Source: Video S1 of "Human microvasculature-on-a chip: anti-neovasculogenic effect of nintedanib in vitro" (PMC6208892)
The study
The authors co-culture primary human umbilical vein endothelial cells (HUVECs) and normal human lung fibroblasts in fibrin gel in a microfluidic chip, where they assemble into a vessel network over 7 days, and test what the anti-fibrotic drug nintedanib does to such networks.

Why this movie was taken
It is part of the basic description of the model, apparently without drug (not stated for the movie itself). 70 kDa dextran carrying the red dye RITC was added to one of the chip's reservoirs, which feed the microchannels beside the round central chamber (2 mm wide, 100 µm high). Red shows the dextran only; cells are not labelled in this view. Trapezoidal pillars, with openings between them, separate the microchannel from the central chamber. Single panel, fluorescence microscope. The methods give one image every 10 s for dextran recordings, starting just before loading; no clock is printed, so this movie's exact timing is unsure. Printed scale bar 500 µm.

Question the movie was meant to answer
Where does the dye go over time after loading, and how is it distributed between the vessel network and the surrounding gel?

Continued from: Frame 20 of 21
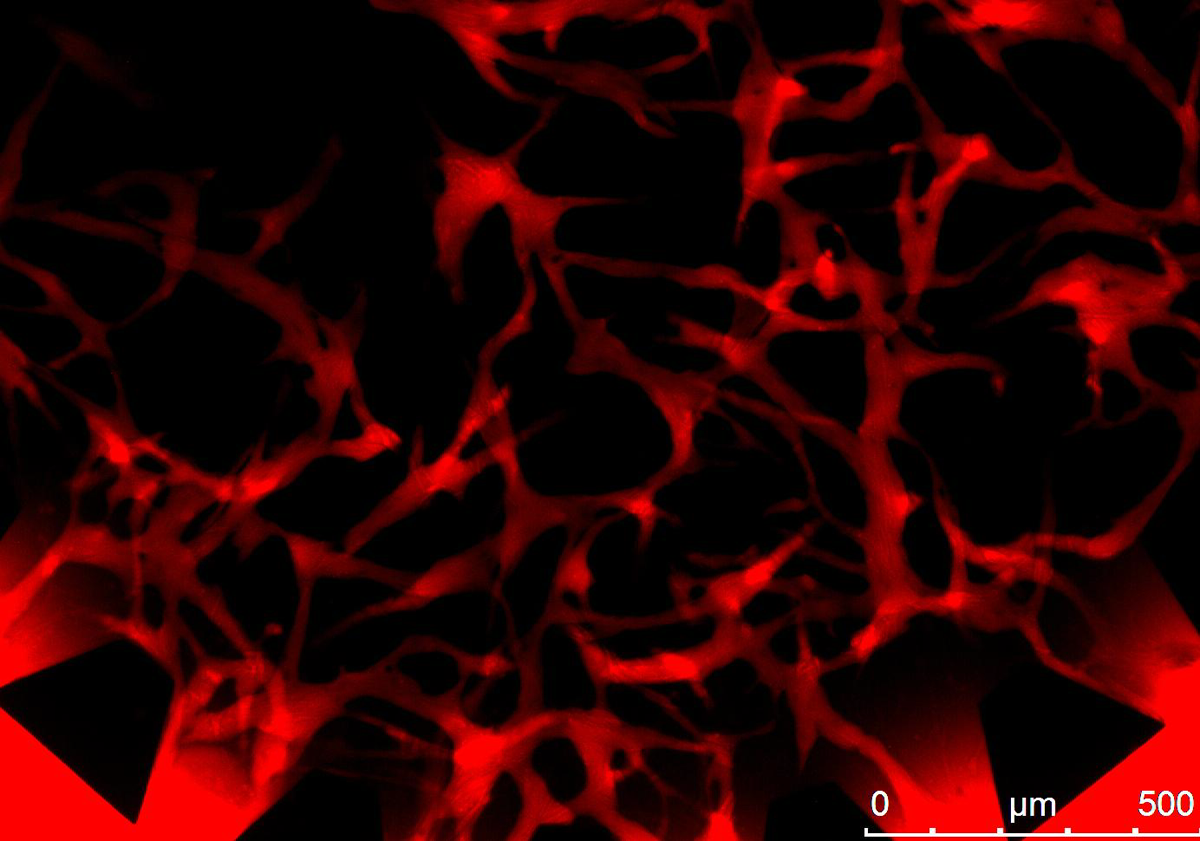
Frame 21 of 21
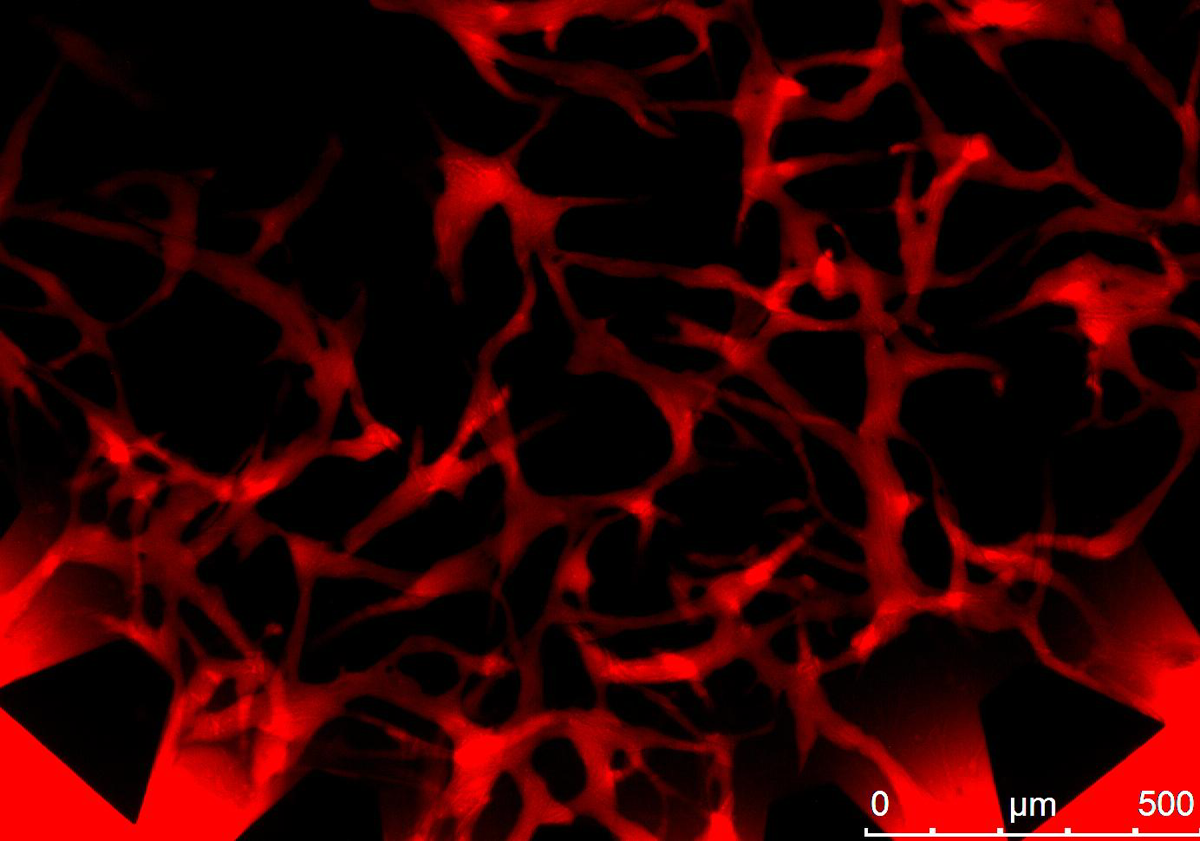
The main routes show no clear change over this last interval: dextran stays level in the trunk and loops. The slow processes have not stopped, however. Blind tips and the gel beside the right pillar each gain about a tenth in brightness, while the gel gradient's edge moves inward only by micrometres. Fast filling through joined lumens has ended, leaving diffusion through bare fibrin and into poorly supplied lumens; the edge of spread slows as the gradient flattens.

The distribution now answers the question on this timescale, although it is not yet final. Most dextran inside the chamber lies within the endothelial tubes, while gel enclosed by loaded interior loops stays dark and tracer outside vessels is concentrated at the channel openings. Since fibrin at those openings admits the tracer, the endothelium is probably what retains it, though shorter exposure inside the chamber and leakage too faint to display could contribute.

The upper-left region is still largely empty. Dextran reports only lumens it can reach, so that area may lack vessels or hold endothelial cords that are closed or unconnected.

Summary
HUVECs in this fibrin co-culture, supported by fibroblasts not visible here, have formed open, interconnected tubes that drain dextran from the microchannel and separate it from the gel. Times assume the uncertain 10 s per frame. At frame 2 (about 10 s), tracer had entered vessels near the openings. By frame 3 it had run more than 400 µm further, far too fast for diffusion, so pressure probably drove flow from the loaded reservoir. Slower bridges and the left arcade filled by frame 5 (about 40 s). The lower trunk and central loops had reached about 95% of their final brightness by frame 11 (about 100 s); the upper trunk and left arcade lagged. Tapered side branches kept filling to the end, probably by diffusion in lumens with little through-flow. Meanwhile, dextran spread smoothly through bare fibrin at the openings, its edge slowing from about 14 to 8 µm per frame but still moving at frame 21 (about 200 s). Interior gel stayed dark beside loaded vessels, as expected if the endothelium retains a solute close to albumin in size.

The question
Dextran moves from the channel into the vessel network first, fast through the main routes (frames 2–5) and then slowly into side branches (frame 8 to the end). It also enters exposed gel at the openings from frames 3–5 onward, reaching more than 200 µm by frame 14. At frame 21, most tracer inside the chamber is in lumens; gel enclosed by interior loops is dark. The movie answers the distribution question clearly over these few minutes. It answers barrier quality only partly: faint signal is cut off at black, recording is short, and there is no leaky-vessel control. In a comparable chip, HUVEC networks passed 70 kDa dextran at about 0.4–1.4 × 10⁻⁶ cm/s (PMC5556097). By a rough estimate, that would leave only a few percent of the lumen concentration beside a wall after 200 s, so dark gel excludes gross leakage but not ordinary permeability. Timing and flow rate stay uncertain, and a steady signal cannot show whether flow continues.

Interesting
1. Tapered side branches, including the flared upper-left node and a hooked spur off the right trunk, fill late, at a pace like that of dye spreading through fibrin. They may be lumenised sprouts or regressing branches without through-flow. Late filling is clear; identity is a guess. In the study's other movie, of a network assembling, one limb of a loop breaks and leaves separate ends, so regression is plausible. Labelled HUVECs followed for hours would show growth or retraction, and beads would show stagnation.

2. The upper-left region stays largely unfilled while neighbouring vessels are loaded. It may lack vessels, or contain closed or unconnected cords. The perfusion gap is certain, its cause unknown. CD31 staining after perfusion, or loading from the opposite reservoir, would distinguish these.

3. Small dextran-free islands interrupt some wide vessels, notably in the upper right trunk. They could be matrix left in shrinking loops, or tissue pillars that divide a lumen, as in the intussusceptive splitting known in vivo. The assembly movie favours the first, since gel islands there shrink as the surrounding tubes widen. Confidence is low, and overlapping vessels could look similar. Confocal stacks with endothelial, nuclear and fibrin labels, repeated over days, would test this.

